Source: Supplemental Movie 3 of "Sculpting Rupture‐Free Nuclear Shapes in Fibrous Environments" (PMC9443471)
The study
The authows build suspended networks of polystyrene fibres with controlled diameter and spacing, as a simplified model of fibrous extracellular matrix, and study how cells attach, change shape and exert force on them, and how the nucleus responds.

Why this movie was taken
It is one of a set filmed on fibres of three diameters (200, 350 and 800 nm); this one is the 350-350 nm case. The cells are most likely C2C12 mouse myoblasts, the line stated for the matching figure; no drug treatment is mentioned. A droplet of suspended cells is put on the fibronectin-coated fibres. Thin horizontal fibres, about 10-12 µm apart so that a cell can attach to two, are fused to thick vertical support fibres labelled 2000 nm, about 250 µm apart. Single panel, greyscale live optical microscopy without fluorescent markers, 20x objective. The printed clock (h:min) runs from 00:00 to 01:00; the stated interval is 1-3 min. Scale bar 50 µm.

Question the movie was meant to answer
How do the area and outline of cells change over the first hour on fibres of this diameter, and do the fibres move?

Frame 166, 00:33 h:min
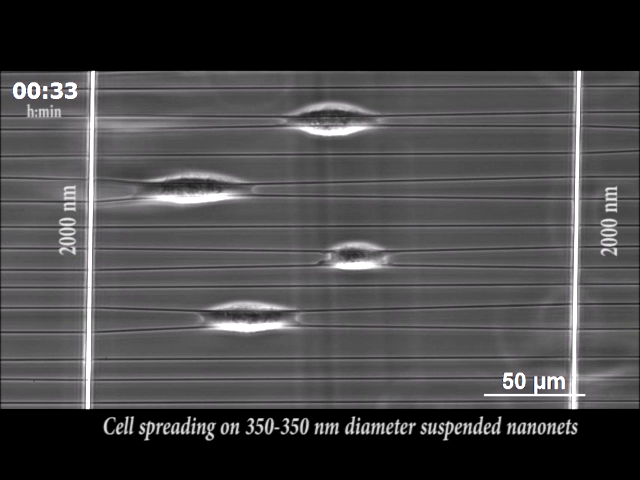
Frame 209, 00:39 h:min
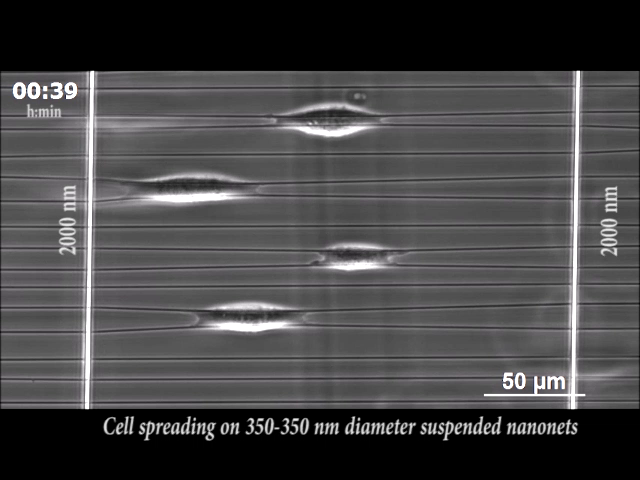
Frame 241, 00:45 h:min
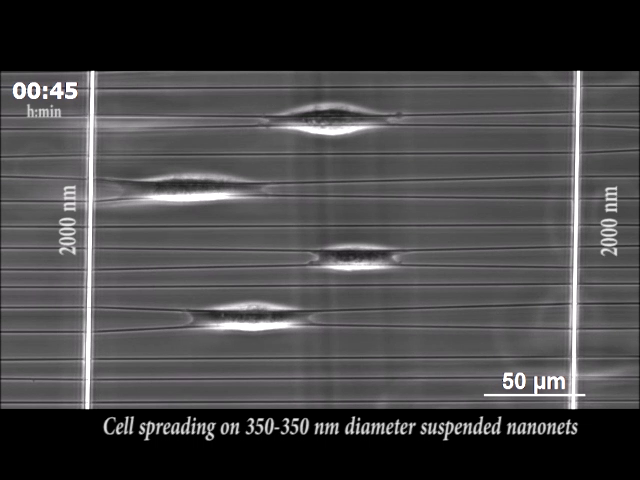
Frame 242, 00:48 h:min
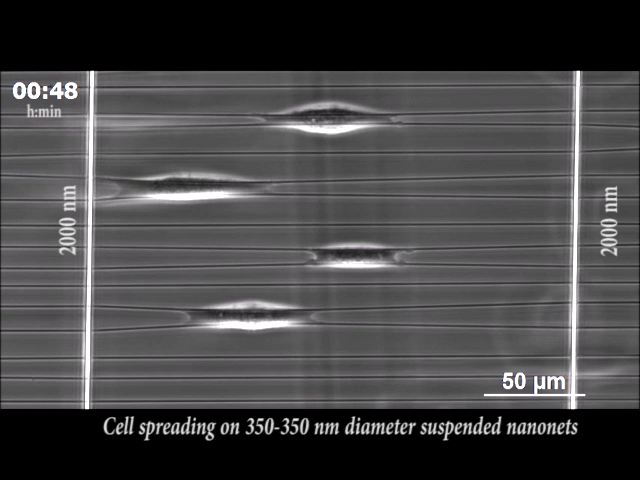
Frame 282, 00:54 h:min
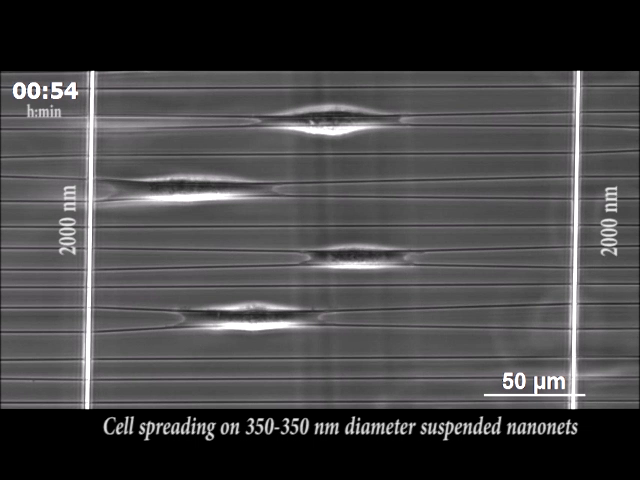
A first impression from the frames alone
Steady fibre bend during lengthening may hide a rising force. Seen: the left cell's fibres stop bending visibly at about 00:30 while the cell lengthens by roughly another 30 µm and its end comes close to the left support; the lowest cell's fibres bend only slowly over the same time. Known: a fibre fixed at its ends is stiffer to sideways load close to an anchor, so the same deflection needs more force there. Inference: as the loaded ends move outward, constant inward dip gives a shorter, steeper free segment, so total force may keep rising although deflection looks flat. The reading of a steady contractile load in earlier notes may therefore be wrong. Alternatively, distributed load along the cell, or real levelling of myosin force, would also fit.

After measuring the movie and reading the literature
Flat fibre bend may mask modest force rise
In one of four cells spreading on thin fibres, the cell closest to a fibre's fixed end stopped bending its fibres further after half an hour; fits of the fibre shape suggest, but do not prove, that its sideways pull still grew by roughly a fifth.

What could not be tested comes first. Fibre tension and pull along the fibre are not visible, and the key number depends on the exact fibre spacing at a bright support.

The observation is real. At the movie's 21 true time points, the left cell's far-side fibres stop converging at 30 min: the slope difference climbs to 0.0345 and ends at 0.0325, against a control scatter of 0.0003-0.0005. Meanwhile the cell lengthens from 56 to 89 µm and its left end comes from about 24 to 9 µm from the support. This holds in 1 of 4 cells. The other three gain 14-24% over the same time, though the top cell, at mid-span, levels from about 36 min and the middle one pauses. Levelling therefore needs no anchor nearby.

Does the flat bend hide a rising force? On a tensioned fibre, total sideways load is tension times the sum of slopes at the two supports. The far slope is excellent data. The near slope is poor, with some 10 px of free fibre at the end. Fits tied to the support mostly rise: 1.10-1.28 fold with string models and 1.17-1.47 with beam models. I checked this by cutting two well-measured cells to the same short windows; their known ratios came back in 2 of 2 when the support spacing was right, but a 0.3 px error in spacing moved the ratio by 0.05-0.15. For the left cell two estimates of that spacing differ by more than that: about 22.15 px outside the support, 22.7-23.1 px by extrapolation. The rise from 30 to 60 min then ranges from 3% to 30%, most fits peak at 51-57 min, and the lower fibre alone can give none. Raw slope sums and an equal-load balance even fall. I keep a rise of about a fifth at 0.6 probability; true levelling stays at 0.35.

The stated refuter is split: slopes do not steepen on the right, and do on the left until about 45 min. Whether loads sit at the ends or along the cell is untested; it alters the sharing, hardly the total.

It does not repeat. A cell near a support on 800 nm fibres bends them more and more after 35 min (0 of 1).

The source paper already fits a fixed tensioned beam with two pole loads, shows mean force rising for the whole hour in Fig 2c, uses cells near mid-span, and shows adhesions at the poles in Fig S4. A 2025 fibre-array paper uses the same tension-dominated mechanics. What is new is one poorly measurable cell near an anchor. It is a sound caution about reading deflection as force, and ordinary.

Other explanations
1) Real levelling, total transverse load within 10% of the 30 min value: far side flat; cell midpoint moves only 194.5 to 198 px; equal-load moment balance -8%; raw sums return to or below the start; top cell levels at mid-span without an anchor nearby. Against: free two-load fits mostly rise and the method passed validation in 2 of 2 cells. Probability 0.35. 2) Distributed rather than end load: the total is unchanged or slightly larger (1.10-1.28), so it does not explain the rise away, but sharing depends on it: the right share falls about 10% with end or cluster loads and 27-49% with loads over half cells. Cannot be separated here; paper stains show polar paxillin clusters from 20 min. 3) Artefact: excluded for the plateau by control fibres. For the near-side rise, halo and anchor errors remain able to remove most of it. Probability 0.05 that a trace artefact explains the entire rise beyond rival 1. 4) Rising in-line force at constant transverse load: stress fibre angle at 350 nm in the paper is roughly flat from 20 min, slightly lower at 60 min (plot reading); untested in this movie and compatible with any of the above.

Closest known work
PMC9443471 (opened): nearest; same assay, same two-load tensioned beam fit, mean force rising to 60 min. Left as new: only one near-support cell whose far-side bend levels. PMC12557527 (opened, passages): clamped fibres in a tension-dominated regime, inverse force fit, contractility rising as a 3T3 fibroblast spreads over 2-3 h, forces high at tips; other fibres and cells, and no such plateau in the passages read. PMC7374753 (opened, passages): same group, same force fit for lateral protrusions and cells on 3-5 fibres. PMC9982589 and PMC2581916: search openings only, no claim rests on them.

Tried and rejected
Tracking the left fibres into the cell (cell edge and halo replace the upper fibre). Free late slopes in 8-10 px windows (slope scatter 0.004, and 0.066 for one fibre in a halo), replaced by fits tied to the support. Equal-load moment balance as proof of no rise, because it assumes the answer; kept as evidence against. Placebo gap offsets of about 0.04-0.2 px near the support. My first report called the plateau unique and said every fit kept rising: both corrected here, since the top cell levels from 36 min and fits fall back at 60 min. Several searches returned unrelated material.

